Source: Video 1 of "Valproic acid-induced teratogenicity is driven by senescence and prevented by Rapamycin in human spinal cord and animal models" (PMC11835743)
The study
The authors grow spinal cord organoids, a 3D model of the developing neural tube, from human induced pluripotent stem cells (WTC line) to study neural crest cells and how the anti-seizure drug valproic acid affects them. The cells carry a genetic switch: when SOX10, a neural crest gene, is expressed, they make the photoconvertible protein mMaple and the recombinase FLPo, which permanently turns on GFP in that cell and its progeny.

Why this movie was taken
It belongs to the basic live-imaging description of the reporter organoids. The text mentions no drug for it. The sample frames show one panel with only green signal: GFP marks cells that express or once expressed SOX10, and unconverted mMaple may also contribute (not stated). Cells without the reporter are dark. The text describes imaging over 6 days; the exact start, frame interval, clone and scale are not given, and no clock or scale bar is visible in the sample frames.

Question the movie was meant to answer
How do the labelled cells within the organoids behave over time, in number, position, shape and movement?

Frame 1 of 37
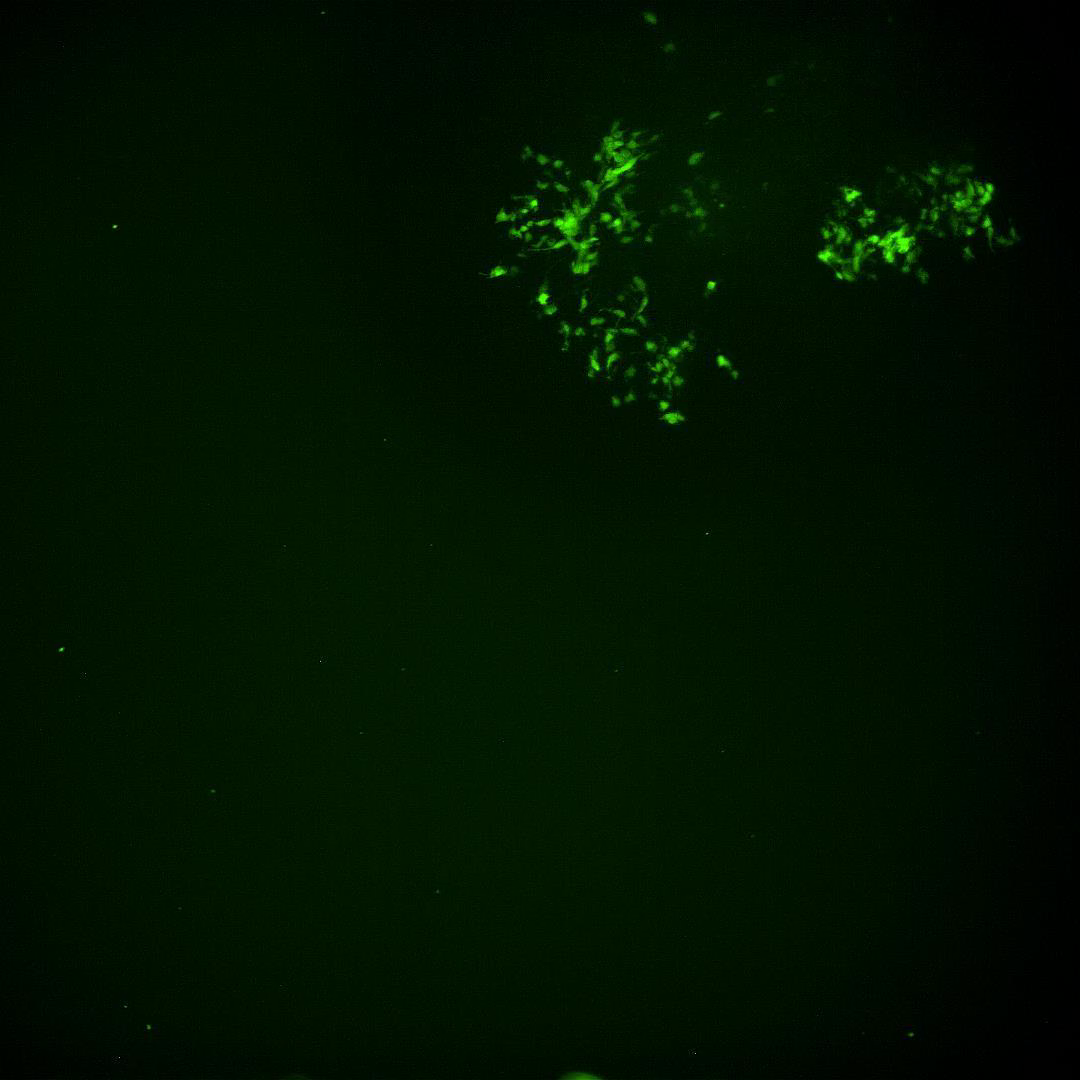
Spinal cord organoids imitate the developing neural tube, and some of their cells are taking the neural crest path. In embryos, crest cells arise at the dorsal border of the neural tube, loosen their epithelial contacts, and migrate away to form peripheral neurons, glia and pigment cells. SOX10 switches on around the time they are specified and leave, and it later persists in glial and melanocyte lineages. Here SOX10 expression drives FLPo, which permanently turns on GFP, so the signal records lineage history: a cell stays labelled, as do its daughters, even after SOX10 falls. The movie can therefore ask whether these cells multiply, disperse or change shape.

At the start, a crest-lineage population already exists, but it is restricted to two separate patches, with the rest of the field almost unlabelled. This suggests that SOX10 came on in local territories, or in a few founders whose progeny stayed close. Many cells are individually resolved, some rounded and others spindle-shaped with short processes, and a few lie apart from the larger, looser patch. That mesenchymal look fits cells that have loosened their contacts and may be migrating, although one frame cannot show movement. The unlabelled tissue is dark, so the organoid boundaries, and whether the patches lie inside them or at their edges, remain unknown.

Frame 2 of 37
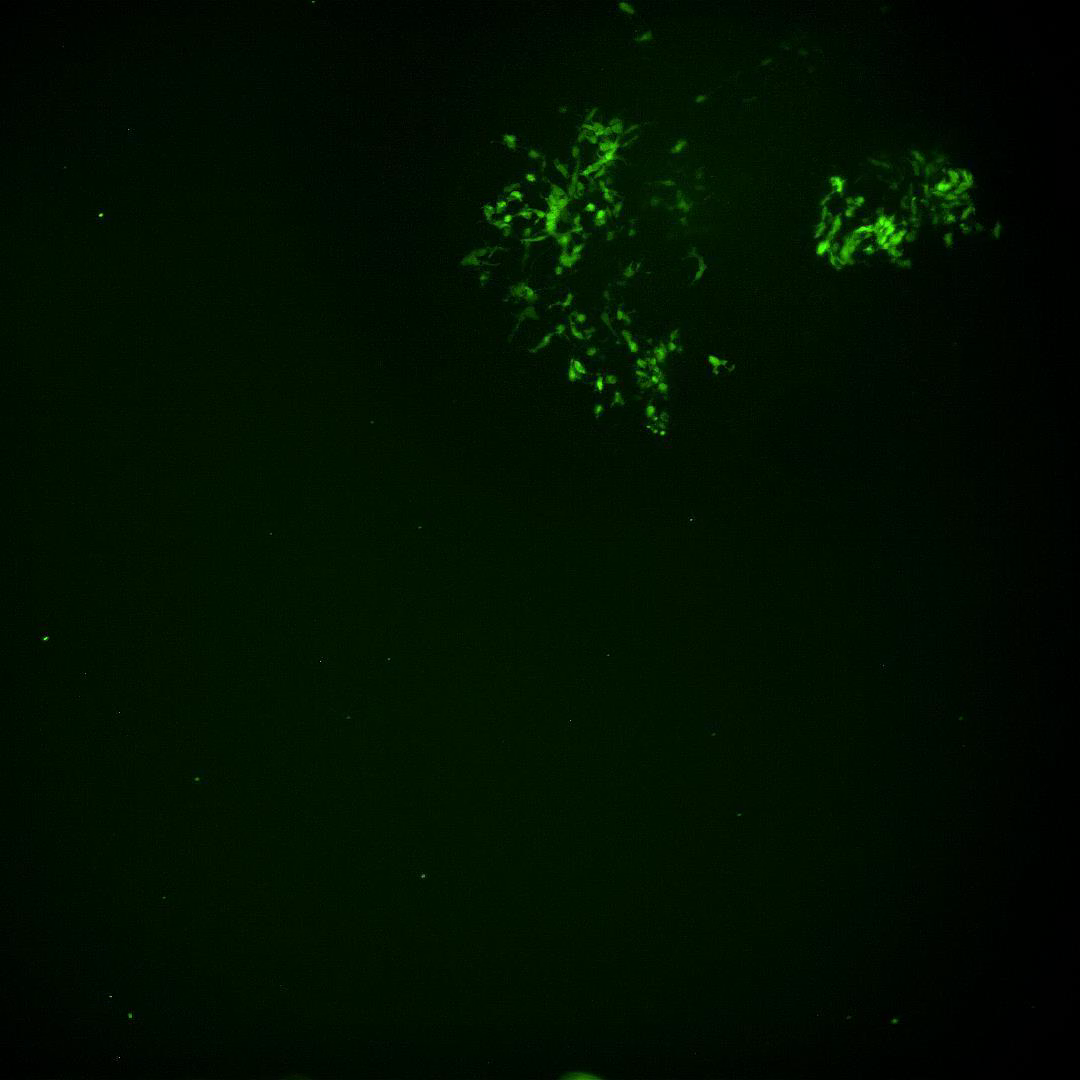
The crest-lineage cells are remodelling their shape and position one by one, within territories that barely change. After discounting a shift shared by the whole field, most of the displacement disappears, and the compact patch and the dense core of the looser one largely hold their arrangement. Real change shows at the looser patch's margins: a compact, rounded cell on the side facing the other patch appears to have become an elongated, curved one, nearby isolated cells now bear branched processes, and cells on the far margin have spread and dimmed, though sharper focus may exaggerate some of this. This supports the mesenchymal reading: such cells probably extend and retract actin-driven protrusions as they probe their surroundings, without yet moving far as a group.

At one tip of this patch, a spread cell is replaced by several small, bright, round bodies. They could be a dying cell's fragments, or blebs or regrouped neighbours. Labelled cell number does not clearly rise.

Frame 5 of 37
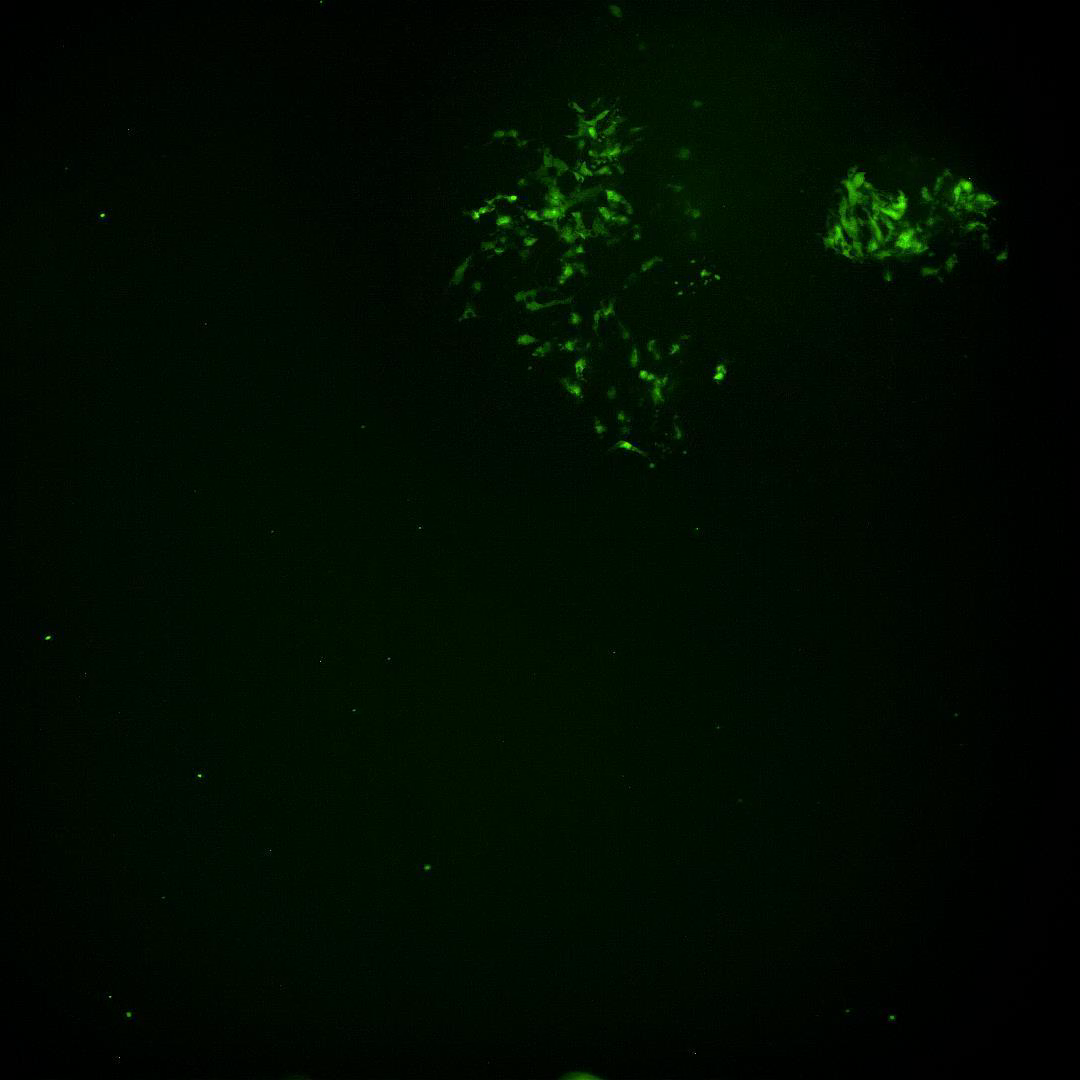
The crest-lineage population is losing cells while the survivors keep rearranging. The curved cell that had elongated between the patches first shrinks into a bright, knotted strand and, one frame later, breaks into a cluster of small bright bodies. These stay separate and scatter slightly. Shrinkage followed by break-up suggests apoptosis, with GFP probably trapped in membrane-bound fragments. The round bodies at the looser patch's tip also disperse and fade, favouring the earlier dying-cell reading over regrouping. Cell death is known to prune crest in embryos, but culture or imaging stress could also cause it.

The branched cell standing apart retracts its processes into a compact, two-lobed body. It may be rounding for division, contracting or two cells in contact; no separation is seen. The looser patch opens up around its core, and spindle-shaped cells now lie at its far margin and tip, consistent with individual migration. In the compact patch, cells become elongated and packed side by side, partly filling its interior, though changing focal depth may contribute. Net expansion in number is still not evident.

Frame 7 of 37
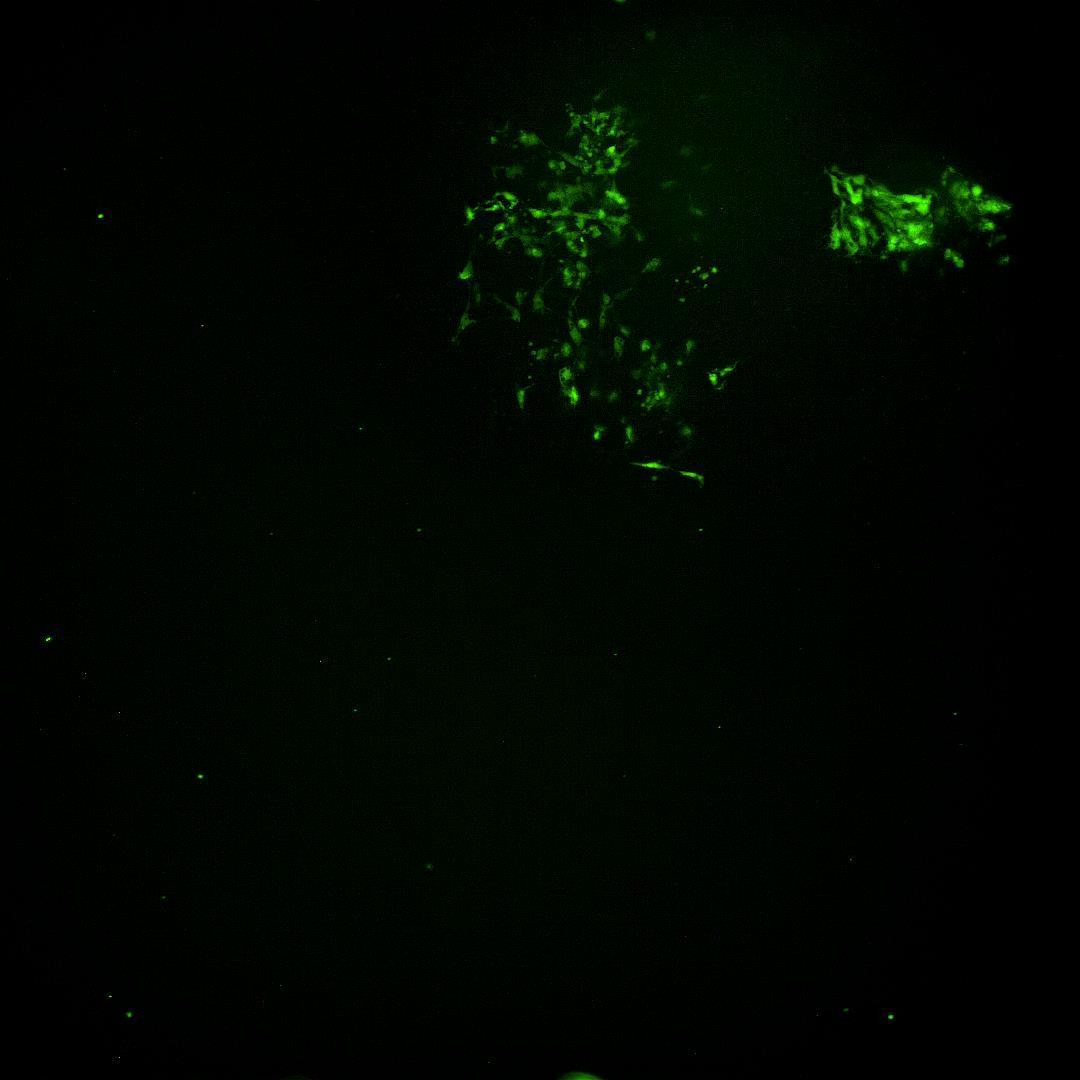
The crest-lineage cells at the looser patch's tip are now extending outward, and one may have divided. The spindle cell there lengthens and moves slightly beyond its neighbours, sending a long process ahead. Two slender cells then lie almost end to end along the line of that process. Division is plausible, but no rounded mitotic stage is caught, and a neighbour could have entered the focal plane.

The isolated two-lobed cell extends a process again and then becomes more irregular, so its rounding was not a step toward death. Whether it is now two cells is unclear. Farther inside the tip, a small group turns into speckled bodies, possibly another death, while the earlier fragments persist, suggesting slow clearance.

The compact patch behaves more cohesively: its elongated cells stay packed together, its edges straighten and its corners draw out. This probably reflects contractile tension or confinement by unlabelled tissue. Possible gains and losses together leave no clear net growth.

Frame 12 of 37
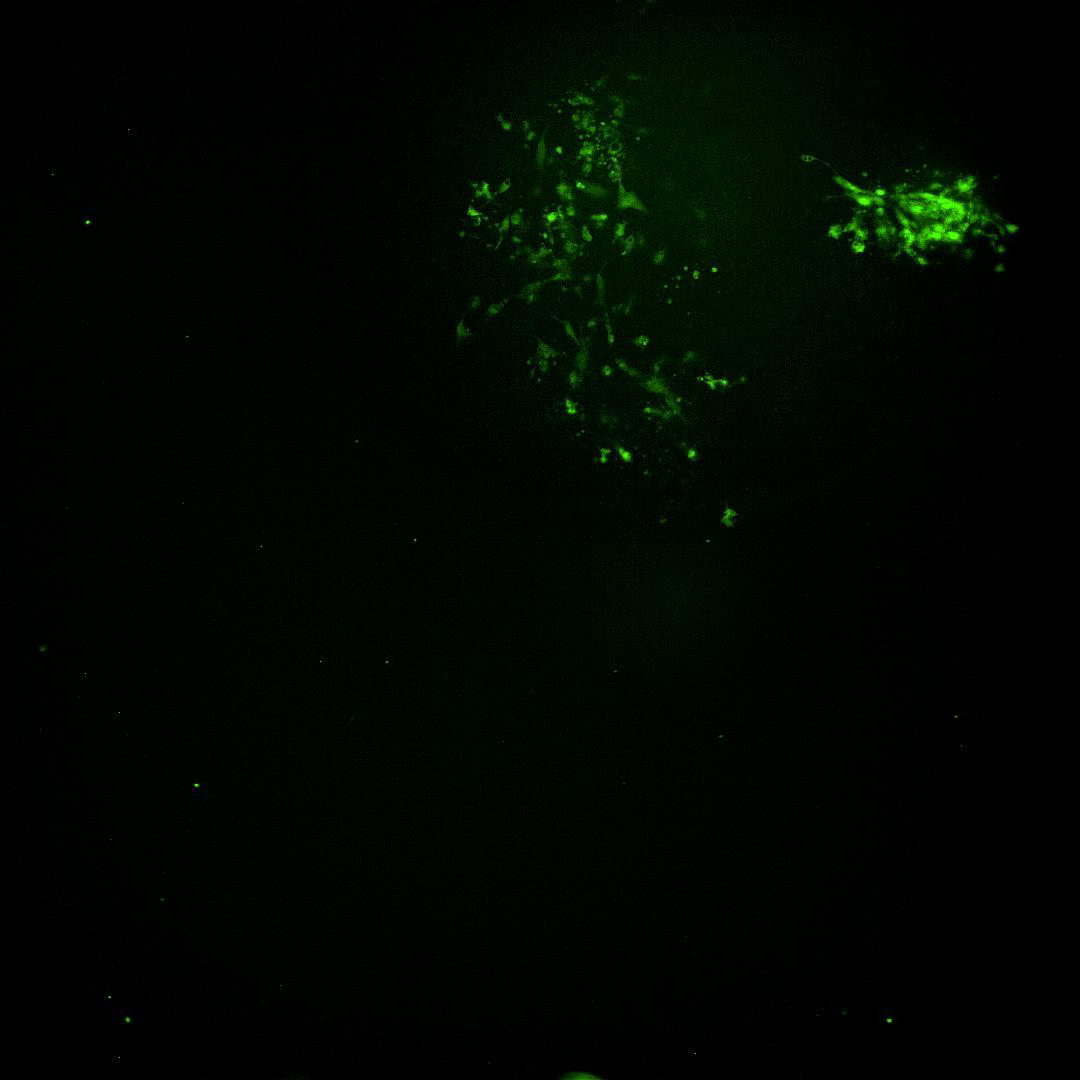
One crest-lineage cell has broken away from the looser patch, and it moves in steps. The end-to-end pair at the tip separates: one spindle cell jumps outward and becomes compact, then stretches again and contracts slightly farther out, now clearly alone. Such a cycle of extending, gripping and pulling in the rear is typical of mesenchymal migration. Its compact phases are not followed by visible daughters, so rounding alone is poor evidence of division here.

More labelled cells probably lie out of focus beyond this patch's tip. A diffuse glow with no resolved cells gathers there from about frame 9 and strengthens through frame 12, while the surrounding haze falls. It could be labelled tissue rising toward the focal plane or deep cells gaining GFP.

The compact patch loses its straight-edged, side-by-side packing and draws into a denser, rounder cluster, as expected if its cells shorten and pull on one another. One corner extends a thin process with a small terminal swelling, which then stays almost still, so it may be an anchored protrusion or an early neurite.

In the looser patch, the once-dense core becomes speckled with small round bodies, probably further cell death, while large, spread cells occupy other parts. Rearrangement and loss still outweigh any obvious growth.

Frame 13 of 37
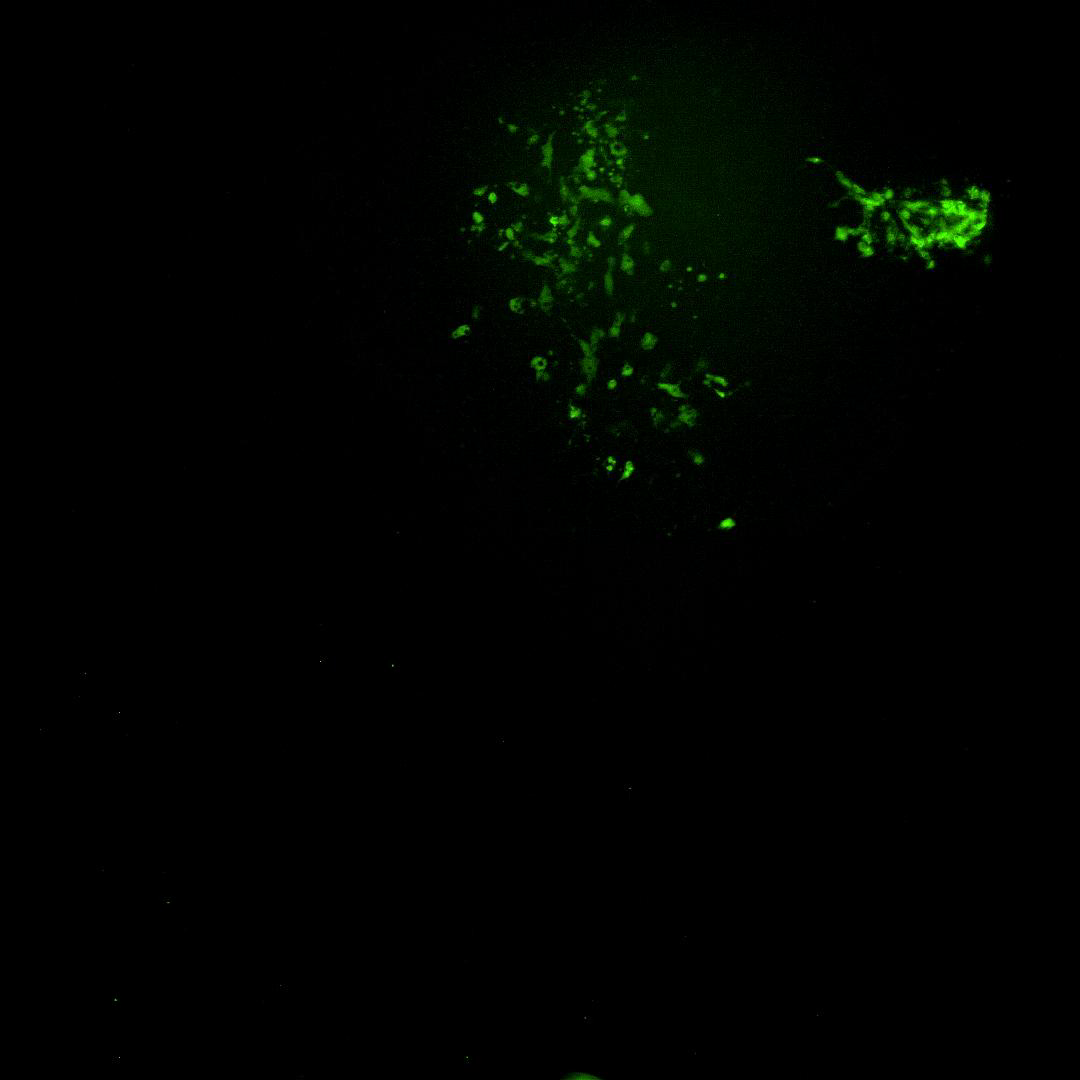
Many crest-lineage cells in the looser patch contract over this interval, and the territories hardly move. The lone emigrant pulls in its spiky protrusions and becomes smooth and compact. It gains almost no distance beyond the small shift shared by the field, so this looks like a pause in its stepwise migration. Several long spindles elsewhere in the patch shorten in the same frame. Such a synchronous response could follow a disturbance of the culture, because the field shifts and the background level drops at this moment; this is a guess. The same drop means that brighter cells need not hold more GFP, and it hides the deep glow beyond the tip.

Near the tip, a long, spread streak resolves into a short spindle cell and a separate irregular one, probably neighbours losing contact. The isolated two-lobed cell now shows two slender bodies side by side, which favours two cells, though a forked cell remains possible. A lobed cell at the tip becomes a few small round bodies, probably another death.

The compact patch loses its drawn-out far corner and looks more open inside, though softer focus may contribute. Its anchored process keeps its place while the terminal swelling becomes spindle-shaped, so the swelling may be a small tethered cell rather than a neurite tip. Net growth is still not evident.

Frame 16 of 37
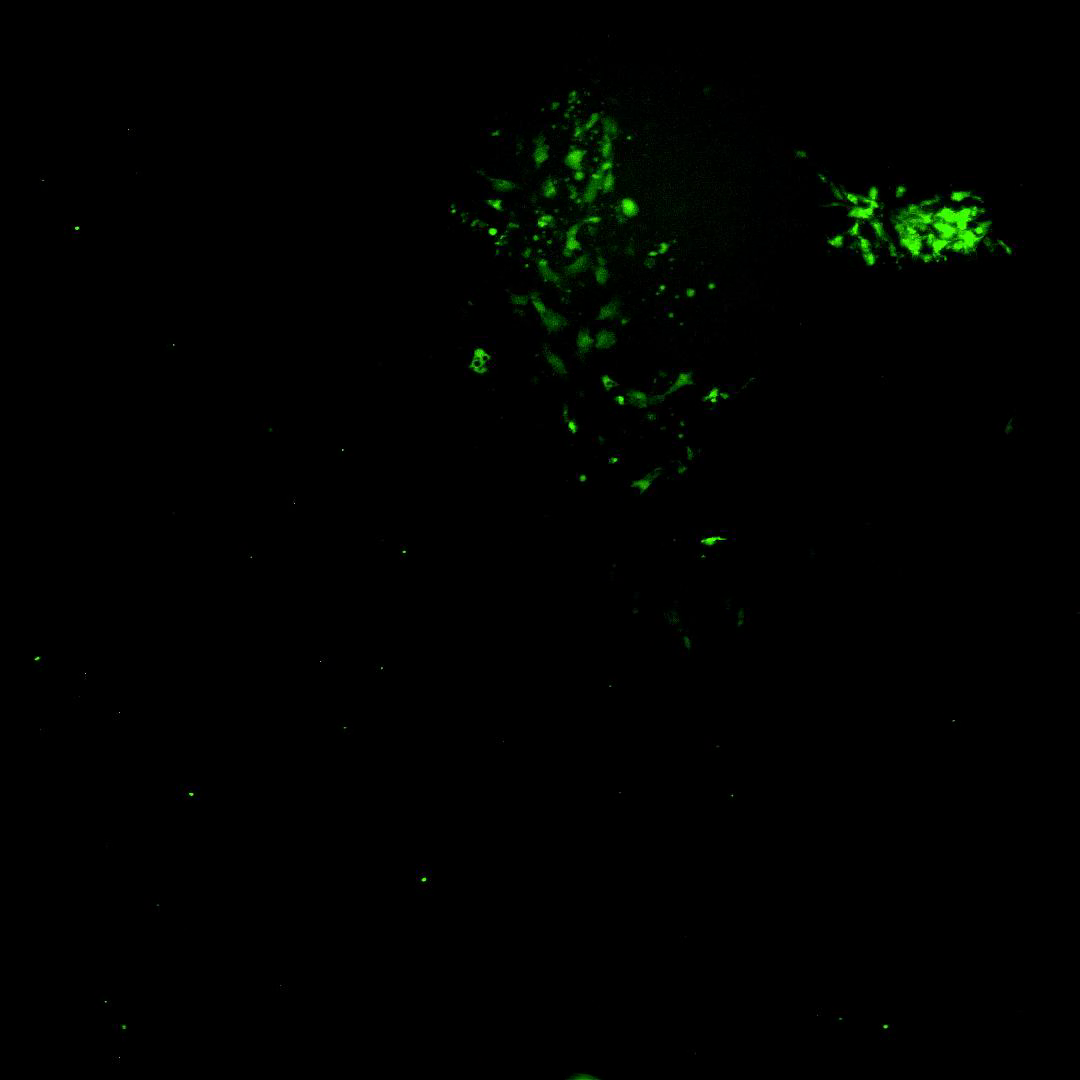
Crest-lineage cells are now meeting as well as separating. In the looser patch, a ring-shaped cell crosses toward the margin over successive frames and joins a cell there, and the two become one lacy body with several dark holes. The holes are probably vacuoles that exclude GFP. The body could be two cells in contact, one engulfing the other, or a degenerating cluster.

The lone emigrant stretches into a spindle again, then shortens slightly, with little net travel, which supports a pause rather than death. A tip cell elongates and shifts sideways. The isolated pair looks like one branched cell again, so division there is less likely.

In the compact patch, a gap deepens between the dense core and a looser group of spindle cells facing the other patch. The tethered body keeps its place at the end of the corner process, changing from spindle-shaped to round, while the thread behind it becomes hard to follow. Its identity as a small cell or a process tip therefore stays open.

A few faint cells become resolvable beyond the looser patch's tip, where the diffuse glow had gathered earlier. They may be deep labelled cells coming into focus rather than new arrivals, and the drop in background haze helps to reveal them.

